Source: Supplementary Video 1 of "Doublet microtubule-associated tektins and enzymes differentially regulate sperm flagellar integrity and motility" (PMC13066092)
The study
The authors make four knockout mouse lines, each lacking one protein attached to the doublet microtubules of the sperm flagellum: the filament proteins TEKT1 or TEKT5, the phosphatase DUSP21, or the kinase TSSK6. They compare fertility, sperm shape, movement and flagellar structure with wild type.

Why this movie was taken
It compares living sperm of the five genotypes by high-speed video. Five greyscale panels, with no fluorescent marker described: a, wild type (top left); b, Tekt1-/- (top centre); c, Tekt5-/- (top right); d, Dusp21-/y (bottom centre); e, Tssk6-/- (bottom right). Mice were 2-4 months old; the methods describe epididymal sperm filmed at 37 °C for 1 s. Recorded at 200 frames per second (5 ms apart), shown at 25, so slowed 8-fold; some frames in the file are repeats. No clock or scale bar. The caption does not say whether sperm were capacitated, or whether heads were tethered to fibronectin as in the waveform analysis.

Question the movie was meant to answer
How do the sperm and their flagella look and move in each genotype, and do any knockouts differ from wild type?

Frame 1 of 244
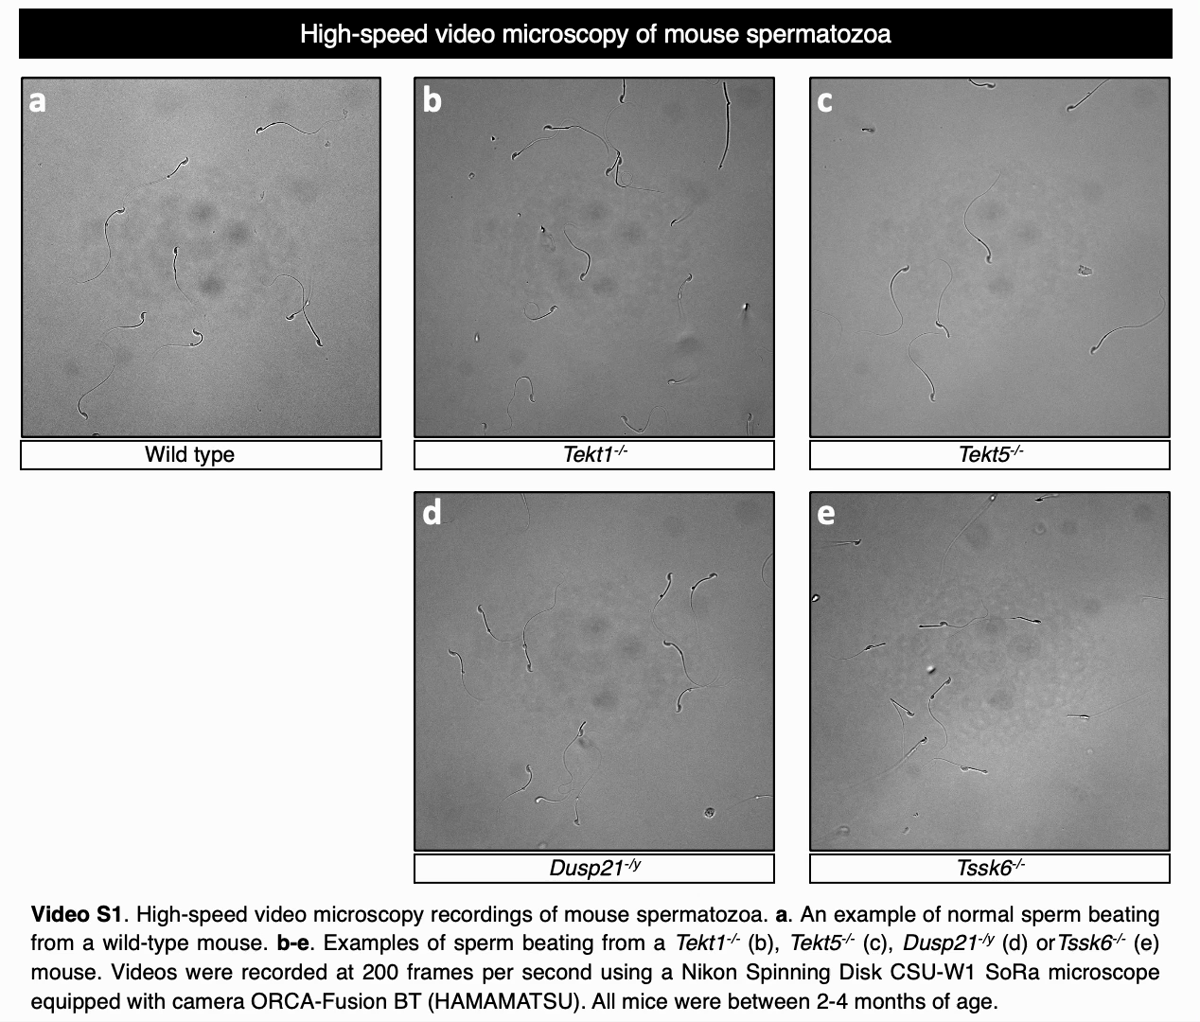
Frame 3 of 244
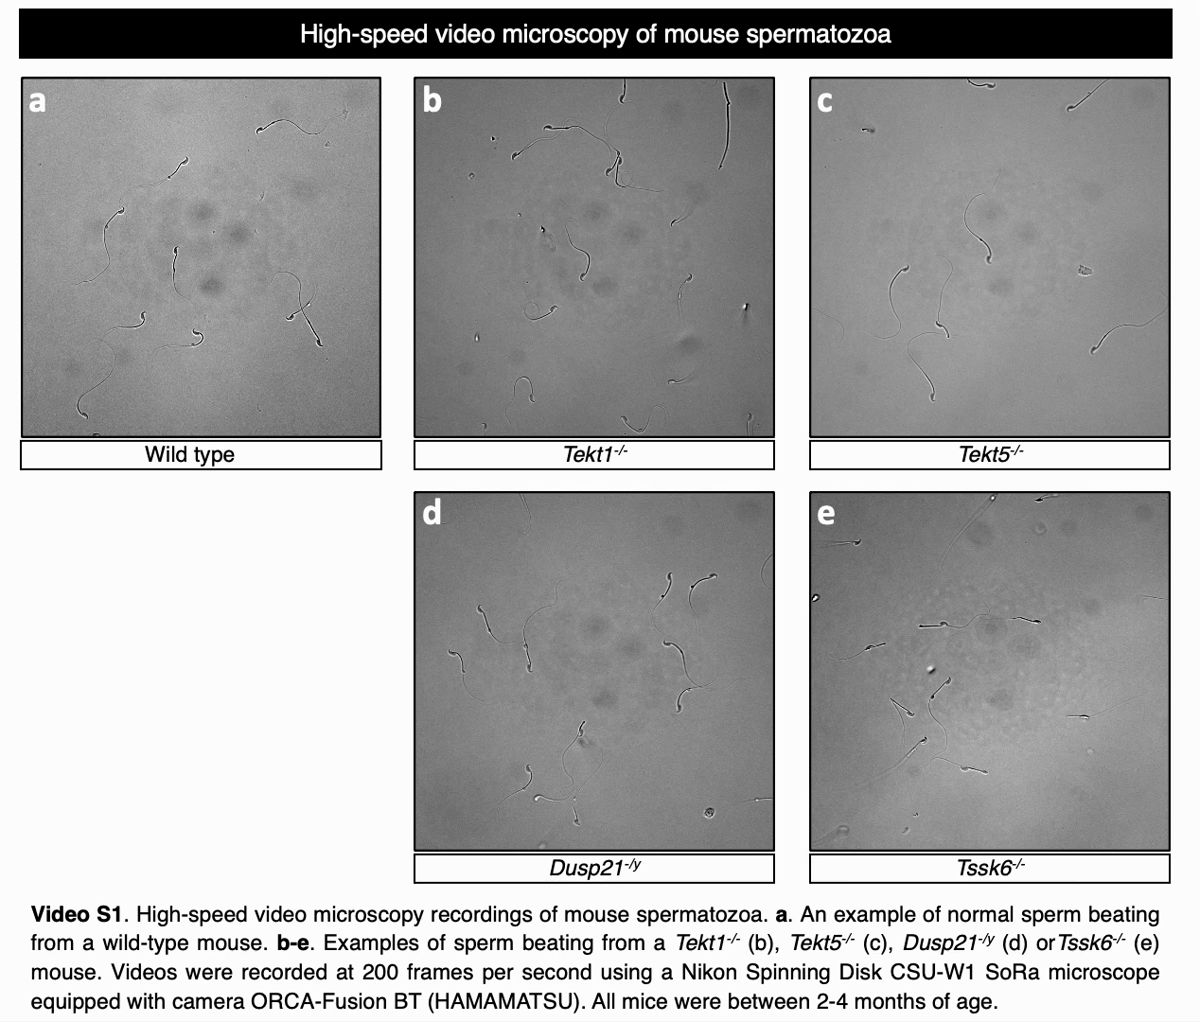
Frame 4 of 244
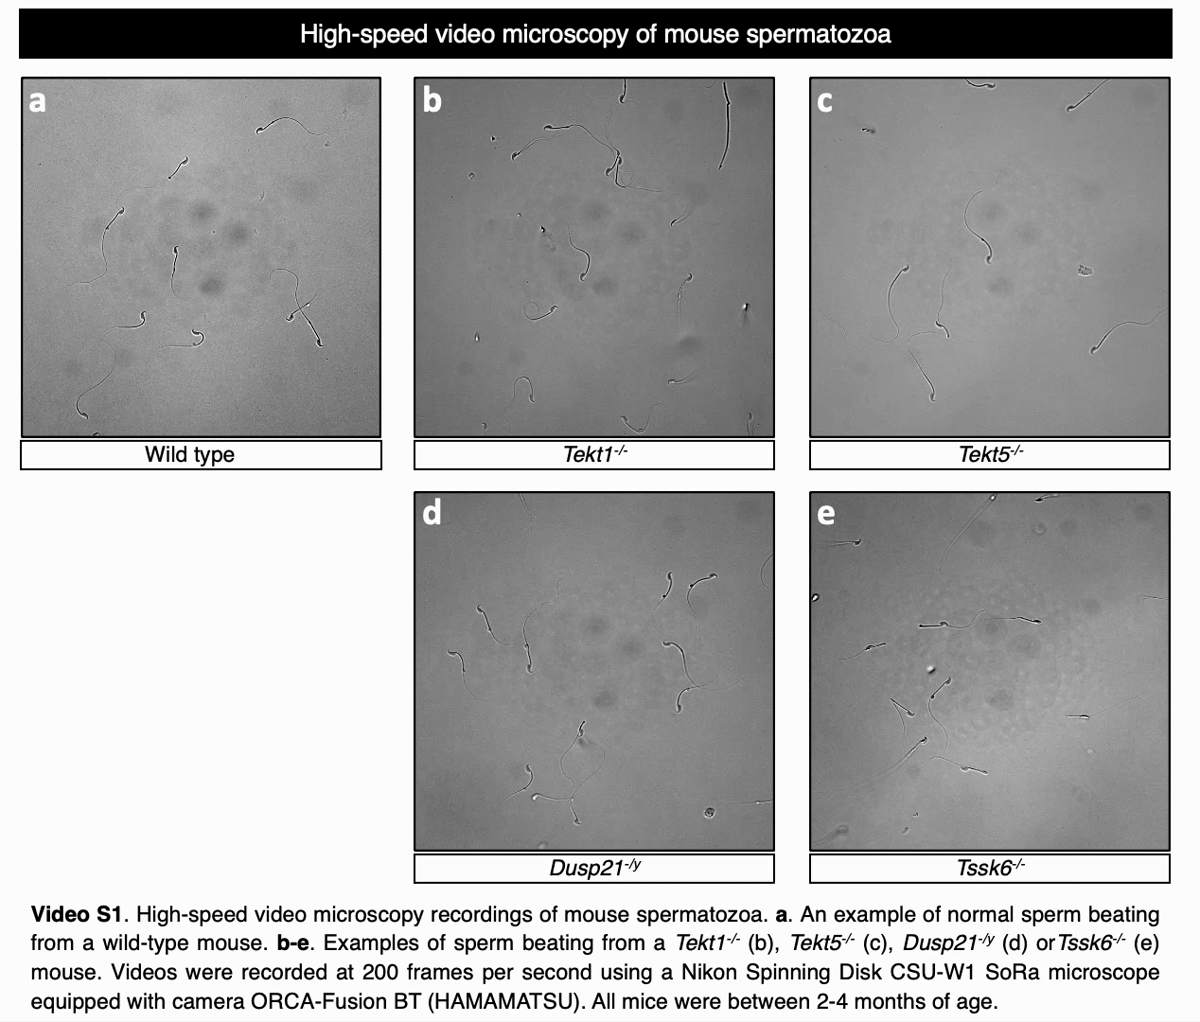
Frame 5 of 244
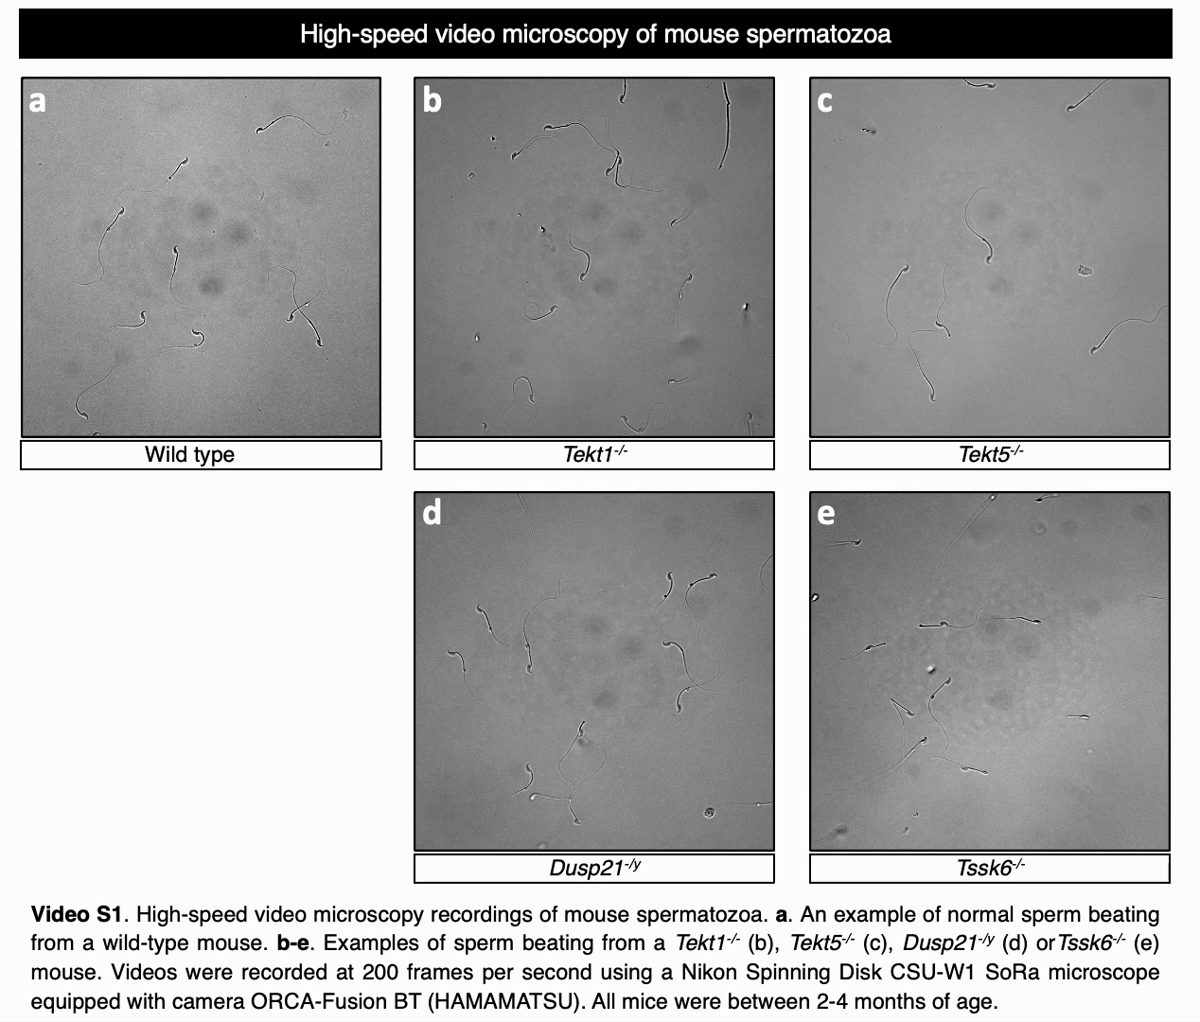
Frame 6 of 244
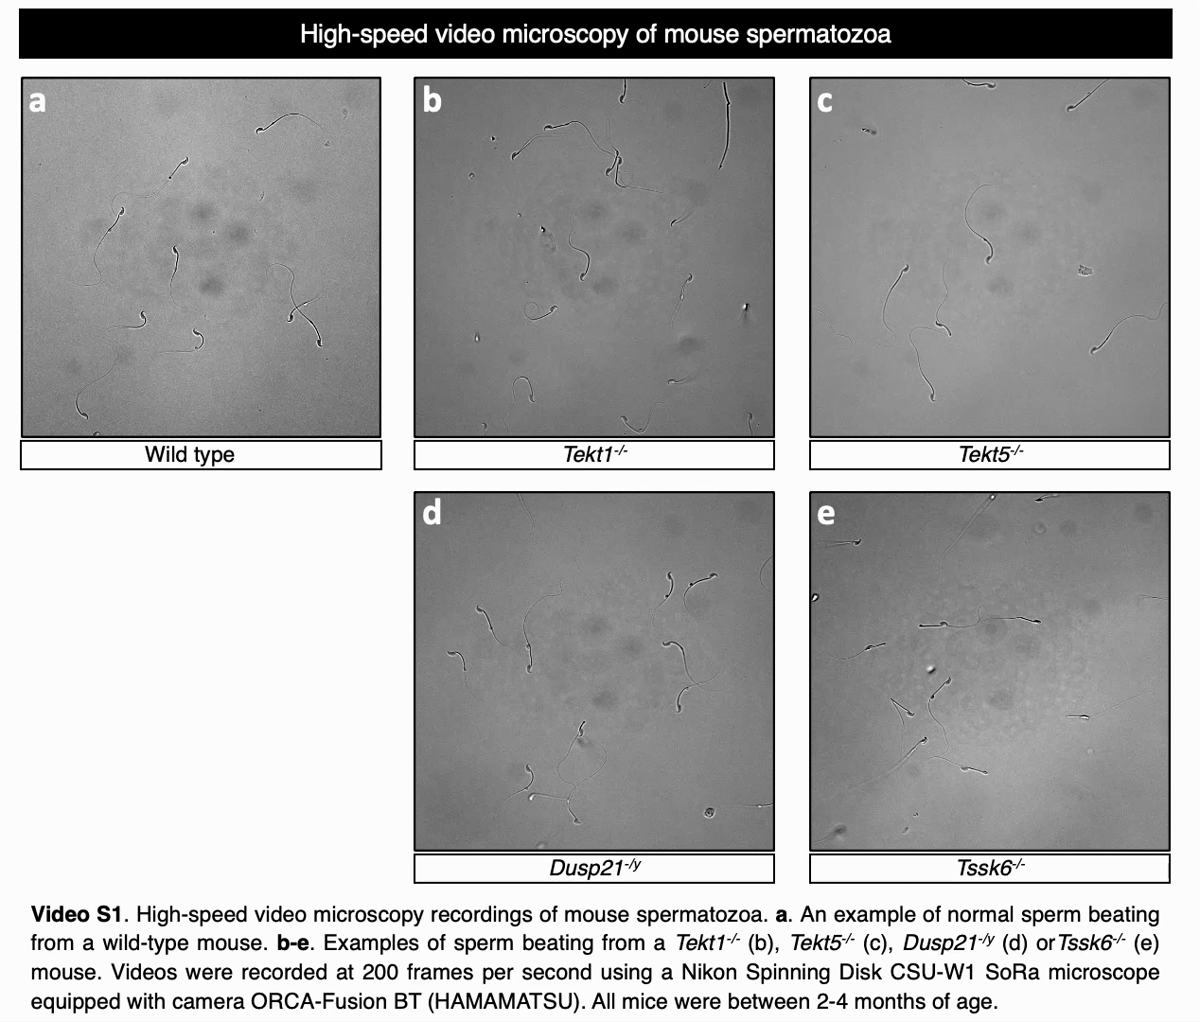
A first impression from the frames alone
Rigid, folded Tssk6-/- midpieces carry thin tails that beat faster than wild type. Seen: rods, kinks and doubled-back midpieces keep their outline for the whole second, while at least two thin tails ripple at roughly 28 and 40-50 cycles per second (rates from the earlier notes). Wild-type midpieces swing at about 9-12. Known: dyneins lie along the whole axoneme, so a principal piece can oscillate by itself. Inference: loss of TSSK6 does not remove motor activity. It locks or folds the proximal flagellum, and the shorter free length may oscillate at a higher rate with small amplitude. A simple motility score would miss this, because the cell looks immotile. The alternatives are a direct change in dynein regulation, or small ripples that wild-type tails also have but hide under larger strokes.

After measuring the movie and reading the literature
Some Tssk6 mutant sperm ripple tails fast
Two of eight sperm examined that lack the kinase TSSK6 ripple their thin tails at 29 and 49 cycles per second while the front part hardly moves, against about 10 for normal sperm, as the source paper already plots.

The cause proposed by the first reader, that a locked midpiece shortens the free tail and so speeds it up, could not be tested. It needs rates against free length in many cells and wild-type sperm with pinned midpieces.

What is seen is narrower. Of eight Tssk6-/- cells traced, two are clearly fast. With repeated frames removed, the movie is one second at 200 frames per second. One cell has a still rod and a tail ripple at 48.8 cycles per second, and its kink moves outward in consecutive frames. Another ripples at 28.9; its rod is nearly still but rocks slightly at the same rate. Still objects lack strong peaks at these rates.

Several measurements went against the description. The cell below the pair makes slow, irregular flicks and its rod moves. The left, folded cell has only a possible ripple near 60 that is not separable from chance. In the fastest cell the outward phase trend is clean only in the outer tail, and its fitted direction is not stable in the second half of the movie.

Two wild-type tails beat at 10-10.9 cycles per second at 17 of 20 positions. I added an artificial ripple to test whether a hidden one would be found. It was recovered at 12 of 16 positions, but the outermost six are too noisy to exclude a ripple of the size seen in the mutant. The main beat clearly differs; a small hidden ripple at the wild-type tip remains possible.

The paper already plots the result. Figure 3f gives Tssk6-/- sperm about 28 Hz on average, up to 50, against about 8 in wild type, with 90 sperm per group; Figure 3g shows a distal beat behind a nearly still proximal flagellum at 0 minutes. The text calls the frequency elevated. Both cells fit that spread.

Altered phosphorylation of axonemal proteins, including dynein arm proteins (Figure 6), explains the speed at least as well as a mechanical effect, although Dusp21-/y sperm also show many changes and beat normally.

The nearest other paper opened is on Odf4 knockout sperm: hairpin flagella, a motionless midpiece and, after capacitation, a principal piece faster than wild type. CatSperz-null sperm also have a rigid proximal flagellum and a distal beat. My earlier lead of a constant bend speed failed a second measurement and is dropped. The finding is real in two cells, already published, and its new part is untested.

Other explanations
1. Codec, repeated frames, flicker or vibration, about 2%. Against: raw frames show the bend and still objects lack the peaks. An empty line reached 2.0x at 28.9 Hz, far below 18.6x.
2. Aliasing of a faster beat (about 151 Hz for cell 1), about 3%. Against: base-to-tip travel in frames 100-103 and implausible rate (established knowledge). For: the fitted direction was not consistent in the second half.
3. Wild-type tails carry the same small ripple, hidden under the large stroke, about 12%. Test run: a synthetic 44.8 Hz ripple of 0.5 px was recovered at 0.39-0.55 px at 12 of 16 wild-type positions; natural 25-60 Hz content in the proximal 10 was 0.17-0.45 px, much of it near beat harmonics. But in the outer 6 positions it was 0.58-1.34 px, so a ripple of cell 1's size is not excluded there.
4. Altered dynein regulation, about 40% as the cause. For: Fig. 6h, k and l show many changed phosphorylation sites, including inner and outer dynein arm proteins. Against: Dusp21-/y sperm also show many changes yet normal frequency.
5. Sticking of the midpiece to the dish alone, about 10%. For: fibronectin dishes in the waveform method. Against: held wild-type heads still have swinging midpieces.

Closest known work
PMC13066092 (source, opened): same genotype, same raised rate and distal beat. It does not argue the free-length mechanism in the passages read.
PMC9941515 (opened), nearest other paper: Odf4-/- mouse sperm have hairpin flagella, midpiece frequency 0, and after capacitation a principal piece faster than wild type (7.8 and 10.8 against 5.3). Differs in gene, lower rates, and slower or similar to wild type before capacitation.
PMC5362262 (opened): CatSperz-null sperm have a rigid proximal flagellum and beat at the distal end; no faster beat frequency in the passages read. It cites Ppp3cc and Ppp3r2 nulls with an inflexible midpiece.
PMC11560130 (opened): acrosomal exocytosis stops the beat; not the same.
PMC8536318 and PMC7444823: abstract openings only.
Left as new: only the free-length idea, untested.

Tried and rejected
Constant wave speed across slow and fast tails: came out against in a second measurement.
Free length setting the rate: lengths judged by eye only, so withdrawn as evidence.
28 Hz in the lower cell: 1.4x and no tracked peak.
Third fast cell (V-folded, 55-62 Hz): not separable from chance peaks.
Box PCA and autocorrelation missed the fast ripples because slow motion dominates; the per-pixel map found both fast cells but also harmonics and noise spikes in other panels.
Ridge tracking jumps on the outermost tail of fast cell 1.
Six extra exact repeats in panel e look like codec skips (inference).

